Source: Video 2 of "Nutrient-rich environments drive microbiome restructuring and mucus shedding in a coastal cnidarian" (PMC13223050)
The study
The author keeps polyps of the sea anemone Nematostella vectensis in artificial seawater, either plain (control) or enriched with dissolved nutrients (R2A broth as a complex source, or peptone as a protein source), and studies the bacteria living on them, the animals' behaviour and population growth. The outside of the body column is covered by an ectodermal mucus layer that carries bacteria.

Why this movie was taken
It belongs to the imaging of bacteria on the polyp surface. Polyps were stained with SYBR Gold, a fluorescent nucleic acid dye used here to show bacteria, and viewed by epifluorescence microscopy. Bright yellow-green is taken as the dye signal; the source of the dim orange-brown of the bodies is not explained. Single panel, several polyps in view, 302 frames. The file has no caption: which seawater treatment these polyps had, the frame interval, total time and scale are not given, and no clock or scale bar is visible in the frames seen.

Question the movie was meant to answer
Where is the stained material in relation to the polyps, and does its distribution change during the recording?

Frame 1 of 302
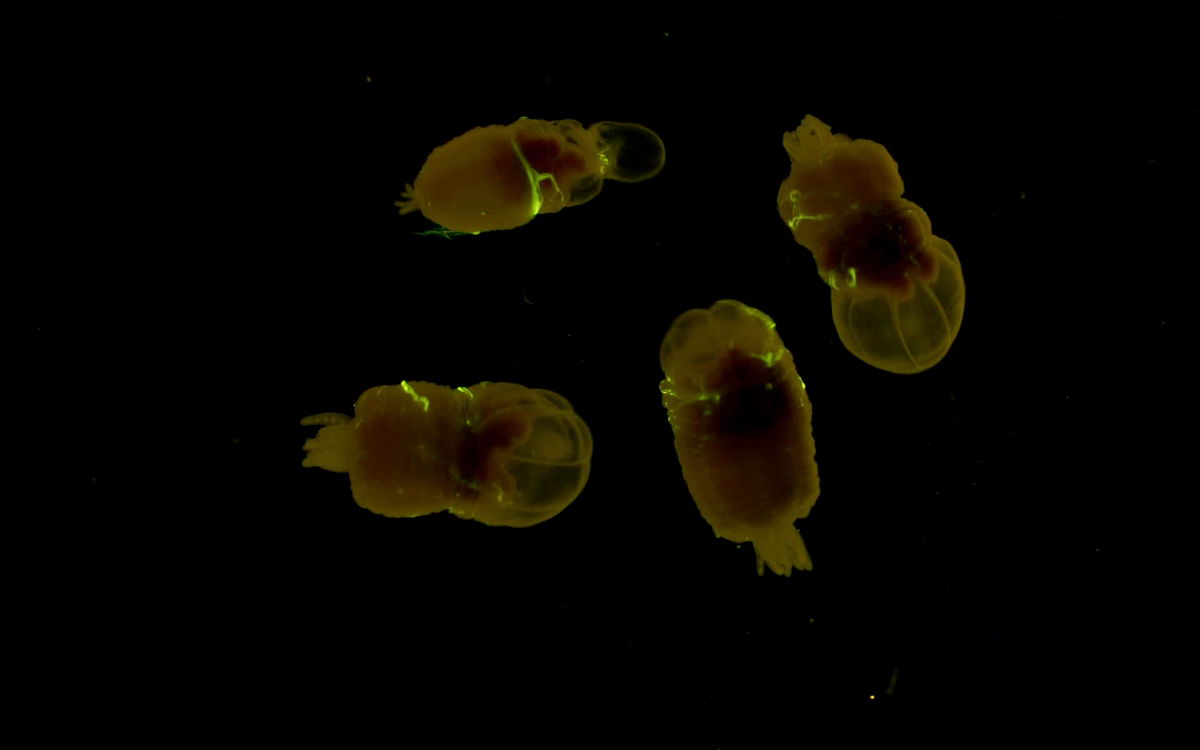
Four *Nematostella* polyps lie unburied, each a two-layered epithelial tube with a tentacle-ringed mouth at one end and a rounded foot, the physa, at the other. The gut fluid acts as a hydrostatic skeleton: circular muscle in the body wall and longitudinal muscle in the eight mesenteries squeeze it from place to place. Here the columns are short and constricted and the tentacles stubby, while fluid distends the physa in at least three animals, stretching its wall so thin that the mesenteries show through as lines. The dark mid-body mass is probably folded mesenteries or gut contents.

The ectoderm secretes mucus that houses bacteria. SYBR Gold signal is concentrated in cords, loops and patches, mostly across the column and at its constrictions, whereas tentacles and most of the physa carry little. One polyp wears a branched, belt-like cord, and a wisp extends off its column near the head. This suggests bacteria-laden mucus gathered into strands rather than an even coat, but the dye also binds host or free DNA, and single bacteria are not resolved here.

The test is whether body movements shift, gather or shed this material; one frame cannot show that.

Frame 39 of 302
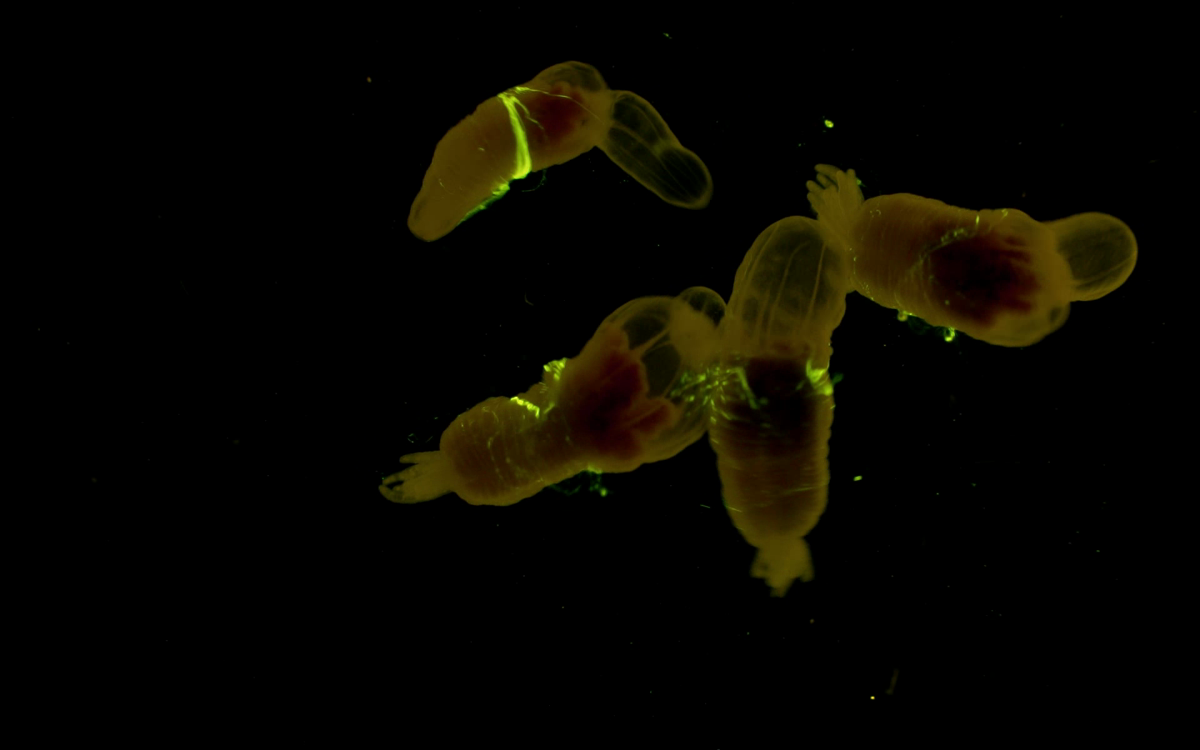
The polyps are pumping gut fluid toward the foot, and this works as burrowing-type peristalsis: circular muscle narrows the column, and the physa swells, pinches and pushes out again. The lower-left polyp advances physa-first until it presses against its neighbour, whose lobed physa unfolds into a long, smooth sac. The uppermost polyp bends its thin physa sideways and no longer shows its tentacles, probably because they are retracted.

The SYBR Gold-stained cords stay with the column, while the newly extended physa stays almost bare. The uppermost polyp's branched cord becomes a compact belt, with tufts trailing behind it, and loose tufts also hang from the right and lower-left polyps. Muscle squeezing probably bunches and loosens mucus, although body rotation also changes which cords face us. A bright speck comes into view by frame 6, exactly where the right polyp's head had just lain, and stays put as the animal moves away. It may have been shed, or it may have been lying on the dish beneath the head. Strands fan out where two polyps touch, but one carried them already, so transfer is unproven.

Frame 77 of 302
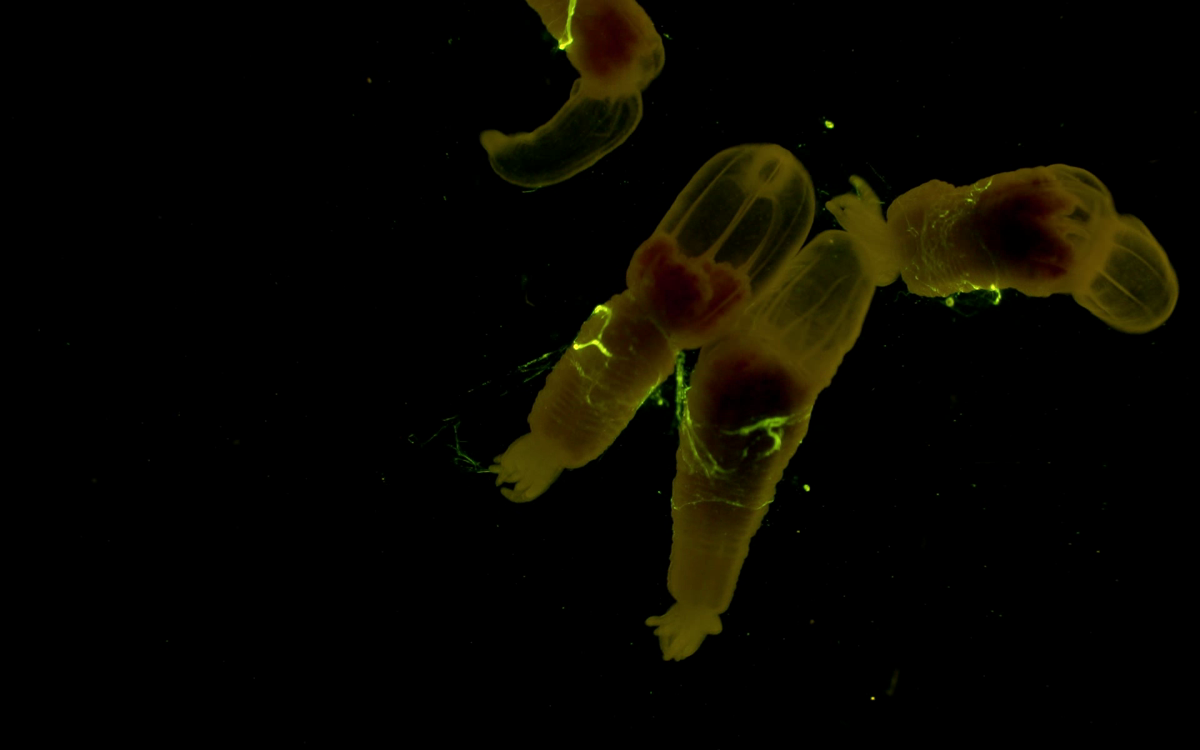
The polyps keep running peristaltic waves, and the lower-left animal uses them to move physa-first. Its physa narrows and reaches forward, touches the uppermost polyp's physa, then fills into a broad sac with its mesenteries spread apart; the column and tentacles follow. In burrowing anemones a swollen physa acts as an anchor, so its inflation may help draw the column along here. The right polyp extends its physa and then pinches it back, with little net travel.

Stained strands trail where the lower-left polyp's head end had been and stay nearly in place as its column passes, so some material is probably being shed or has stuck to the dish. An untouched speck on the dish roughly doubles in brightness in place while a dim scrap beside it does not, so dye is probably still binding; a newly visible strand need not be newly made. Between this polyp and its neighbour, tangled strands pull into a straight cord as the bodies shift, which suggests cohesive mucus; transfer remains unproven. The neighbour's belt tightens across its column, then loosens into folds, probably as its girth changes. The physae stay almost bare. The uppermost polyp carries its belt partly out of view.

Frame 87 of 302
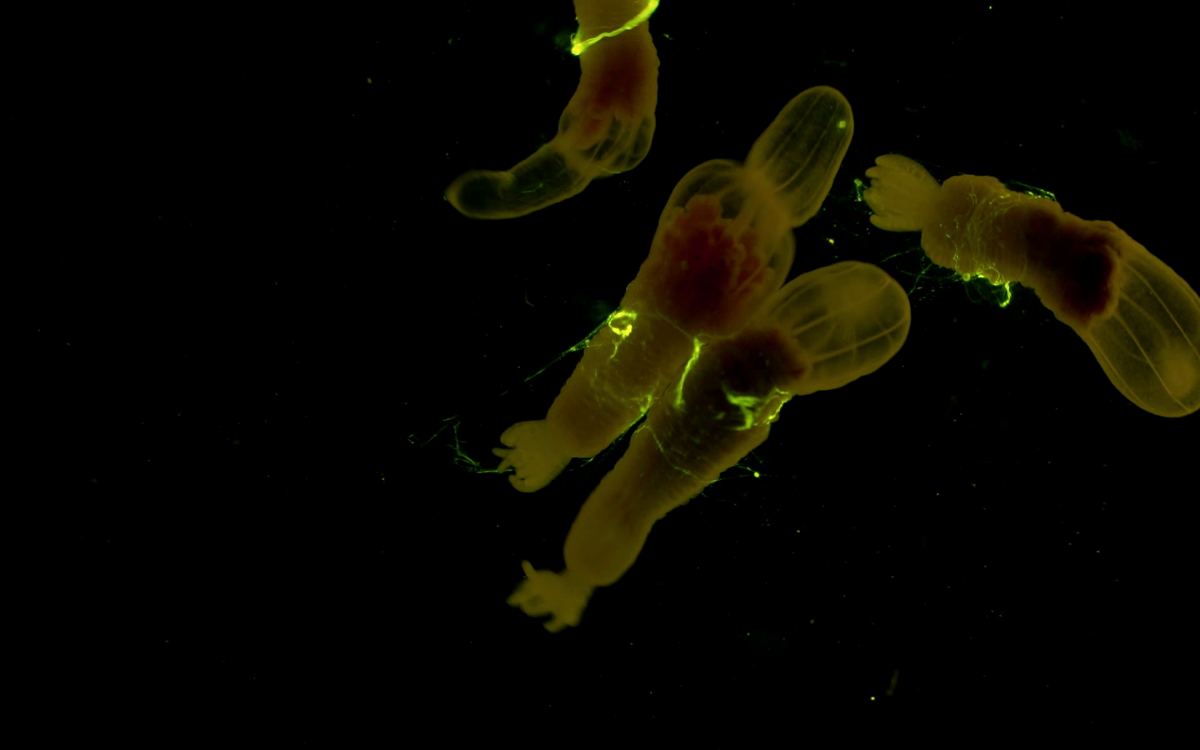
The lower-left polyp completes about two peristaltic cycles: its physa lengthens, pinches to leave a small terminal bulb, refills, then pinches again. Its head end barely moves, so the pumping yields little travel. The dark mass spreads into the swollen base at each pinch and compacts as the physa lengthens, which fits folded mesenteries moved by gut fluid. The neighbour folds its physa, reinflates it to one side, and swings its column alongside the lower-left polyp, probably by unequal contraction of longitudinal muscle.

The stained material is reshaped more than relocated. The lower-left polyp's branched cord closes into a compact loop, perhaps as the skin beneath wrinkles or turns, while the cord between the two columns persists. A speck beside the neighbour moves with its thin belt, so it seems tethered. Strands near the lower-left polyp's head stay in place. A speck now overlies this polyp's bare physa, but it was already there before the physa arrived, so pickup is unproven.

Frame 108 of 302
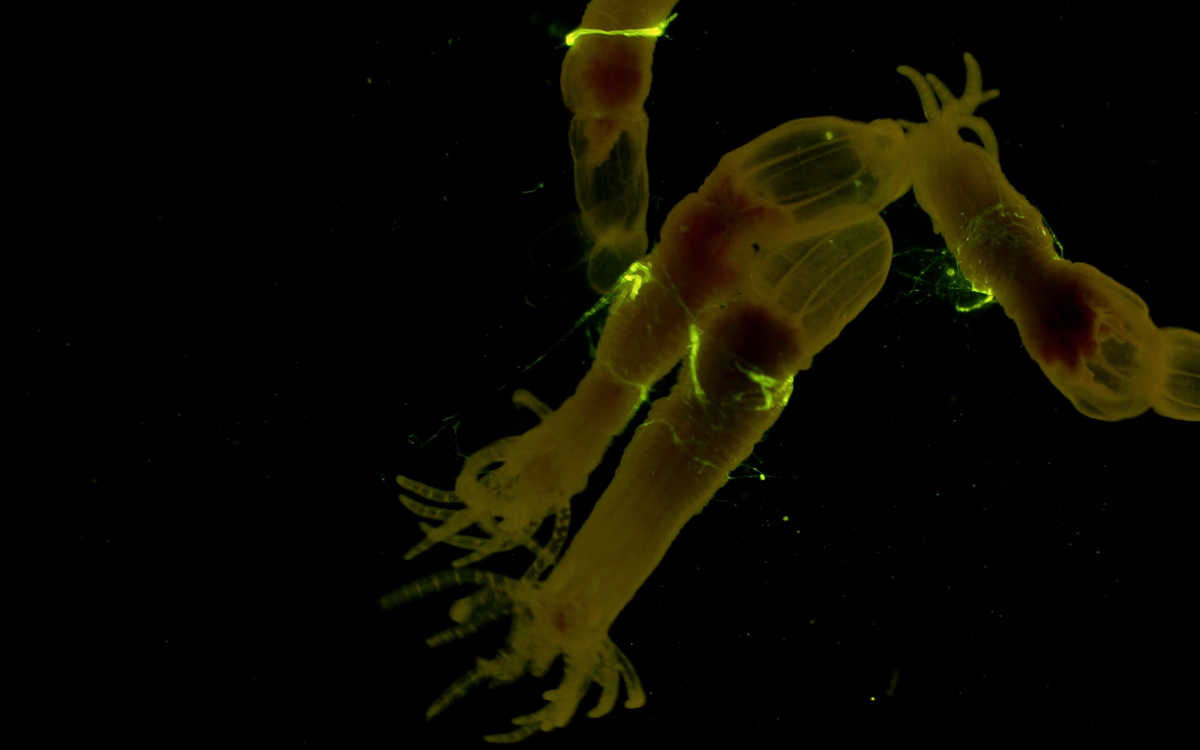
At least three polyps now reopen their heads, sending gut fluid into their hollow tentacles. The mesenteric retractors probably relax, and so must the longitudinal muscle in each tentacle's outer layer, which works against a ring muscle in its inner layer [PMC4088927]. The neighbour goes first: its head swells and bends, its tentacles emerge and lengthen, and its oral column extends. The right polyp follows, and the lower-left polyp swings its still-closed head aside before its tentacles unfurl. Their physae keep pinching and refilling, so feeding posture and peristalsis overlap.

The neighbour's newly exposed oral column and tentacles are nearly free of SYBR Gold signal, while its cords keep their place on the mid-column. Clean tentacles are therefore not just an effect of contraction. When the lower-left polyp moves its head, a curved cord links its column to the strands beyond, so I correct my earlier reading: some of that material is tethered, not shed. The speck over its physa barely follows the wall's lengthening and pinching, suggesting it sits on the dish. The uppermost polyp's physa reaches the lower-left polyp's tangle, without visible transfer.

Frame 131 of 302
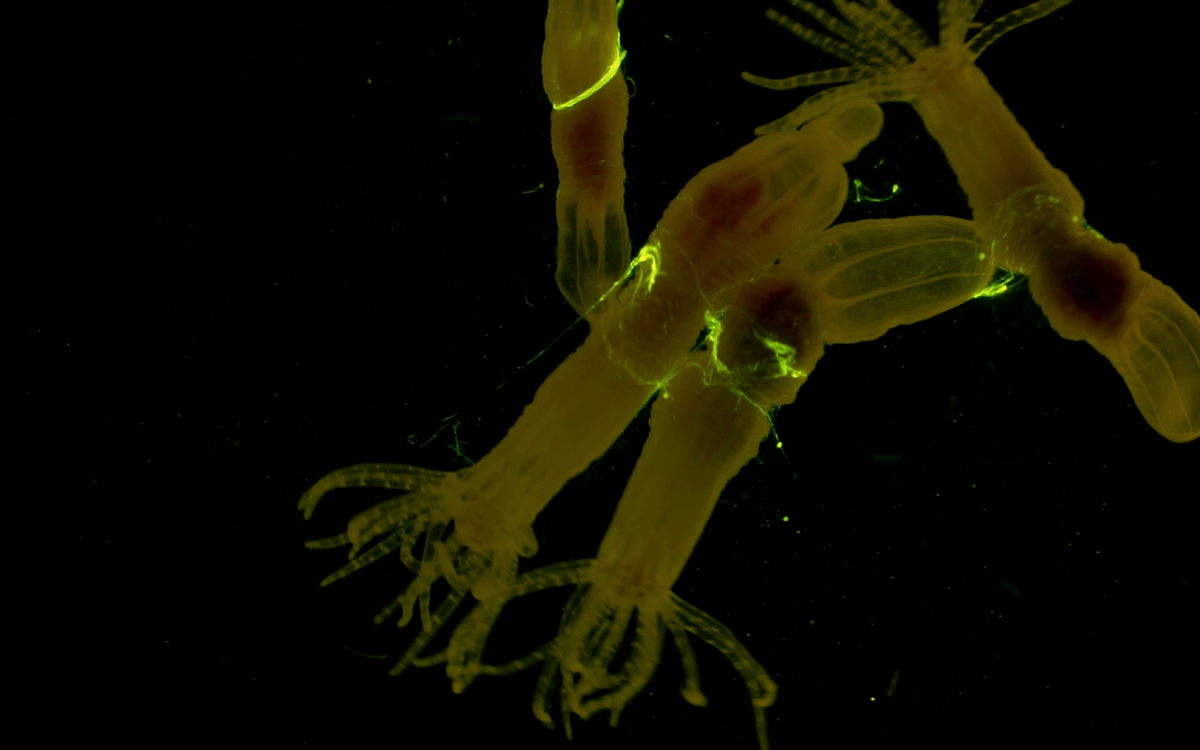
The polyps settle further into feeding posture while the foot ends keep pumping. Three open tentacle crowns lengthen as gut fluid inflates them, the right polyp's most strikingly, and their oral columns stretch. These expanded surfaces still carry almost no SYBR Gold signal, so the stain stays concentrated on the mid-columns.

The neighbour's physa pinches, refills as a round sac, then extends into the loose tangle hanging from the right polyp. By the end, the tangle's open net is pressed into a compact bundle between the physa tip and that column. This suggests deformable, cohesive mucus and shows one animal reshaping another's material, though only withdrawal of the physa could show transfer. The neighbour's own cords gather as its column narrows between oral end and mid-body, and its trailing speck follows. The uppermost polyp's belt advances with its dark mass, so it rides the column.

A short strand stays put as the physae beside it retract and return, so it is probably shed material stuck to the dish.

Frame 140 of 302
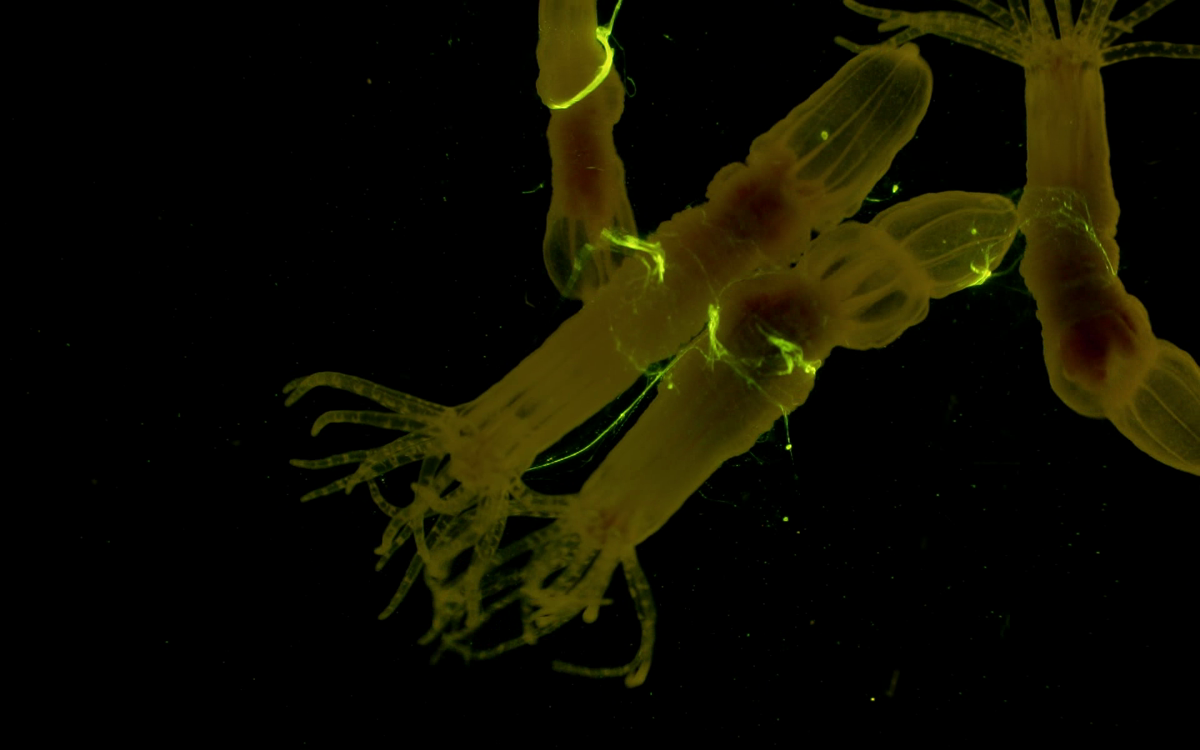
The open polyps now swing their columns while peristalsis continues in the physae, probably by contracting longitudinal muscle more strongly on one side. The right polyp moves its oral column away from its neighbour, taking along its fine stained net, which therefore belongs to its surface. The compact bundle instead stays at the neighbour's physa tip, with faint threads apparently still reaching the right column. The tip narrows, then refills alongside the bundle, and late in the interval both shift slightly together. This makes adhesion to the physa more likely, but does not yet prove transfer.

The lower-left polyp sweeps its head end over the strands outside it, and a long curved cord appears on its other side, probably a tether previously hidden beneath the column. Its bright loop opens toward the uppermost polyp's physa as that physa refills, without demonstrated transfer. The speck over its own physa stays fixed through pinching and refilling, further supporting attachment to the dish. Tentacles and oral columns remain nearly free of stain.

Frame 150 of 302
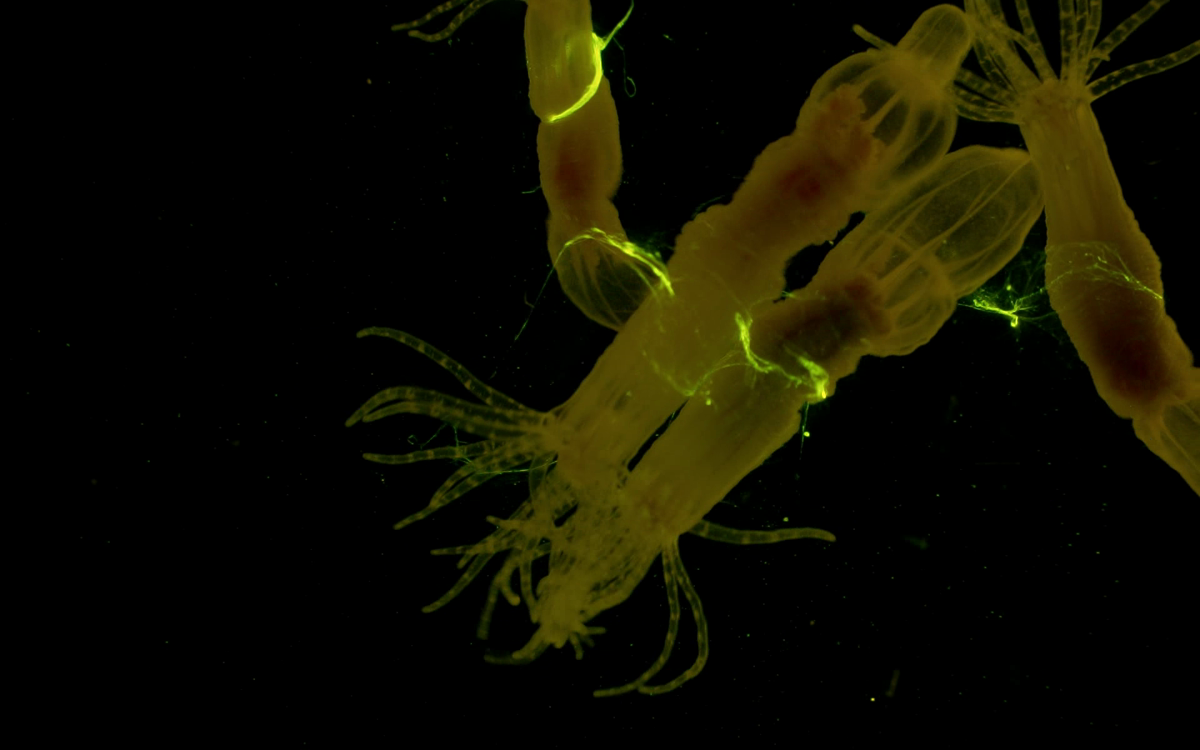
The lower-left polyp draws its head toward its mid-body while peristalsis drives its physa onward. Its oral column shortens, probably by longitudinal muscle contraction, and its dark internal mass moves into the region its swollen foot occupied. This is clearer net travel than in the previous cycles. The uppermost polyp is now also open, assuming the tentacles entering view beside it are its own.

The neighbour's physa pinches and refills past the compact bundle, which opens into branches and shifts with the right polyp's column instead. This weakens my suggestion that the bundle adhered to the physa: most stays near the right polyp, still linked by faint threads, and no transfer is evident.

The lower-left polyp's loop arches over the uppermost polyp's physa when that fills and flattens when it narrows, as a flexible, draped cord would. The neighbour's patches align into one band across its column. The long cord between the columns is hidden as they close together, not demonstrably lost. Strands now overlap the tentacles, which themselves remain weakly stained.

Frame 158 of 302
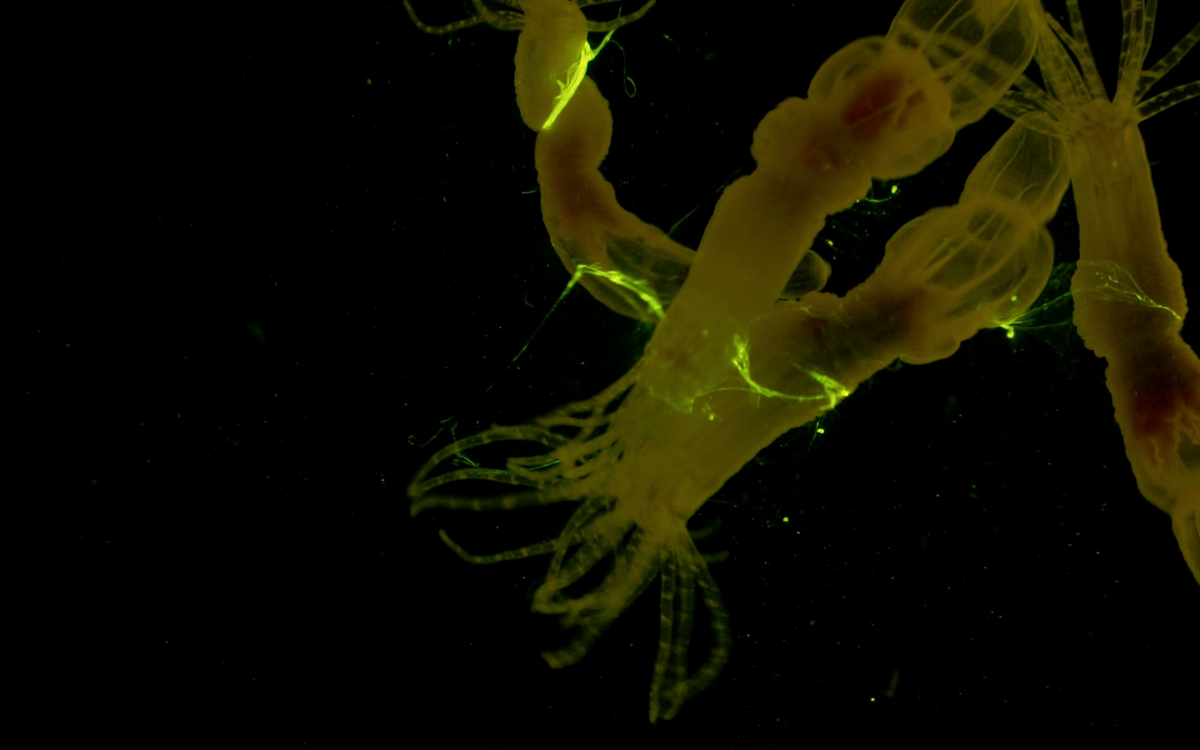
The lower-left polyp makes further net progress physa-first: its dark mass moves into the region its swollen base had occupied, while the physa refills beyond it and the oral column and trailing tentacles follow. Its loop and the faint patch on its column do not travel with it, keeping roughly their place beside the neighbour's band. The polyp is therefore probably sliding through strands held by tethers or the other animals, as a loose mucus collar would allow.

The uppermost polyp pushes its physa beneath this column until the tip emerges on the far side, and the tentacles beside its head are now clearly its own. Its filling and narrowing repeatedly change the loop's arch, while a straight thread leads away from the loop, probably under tension.

The neighbour bends, overlaps the lower-left oral column, and pinches its lengthening physa. The compact bundle touches it but shifts with the right polyp's net, so transfer remains unproven. Specks exposed between the separating foot ends may simply have been covered. Tentacles still stain weakly.

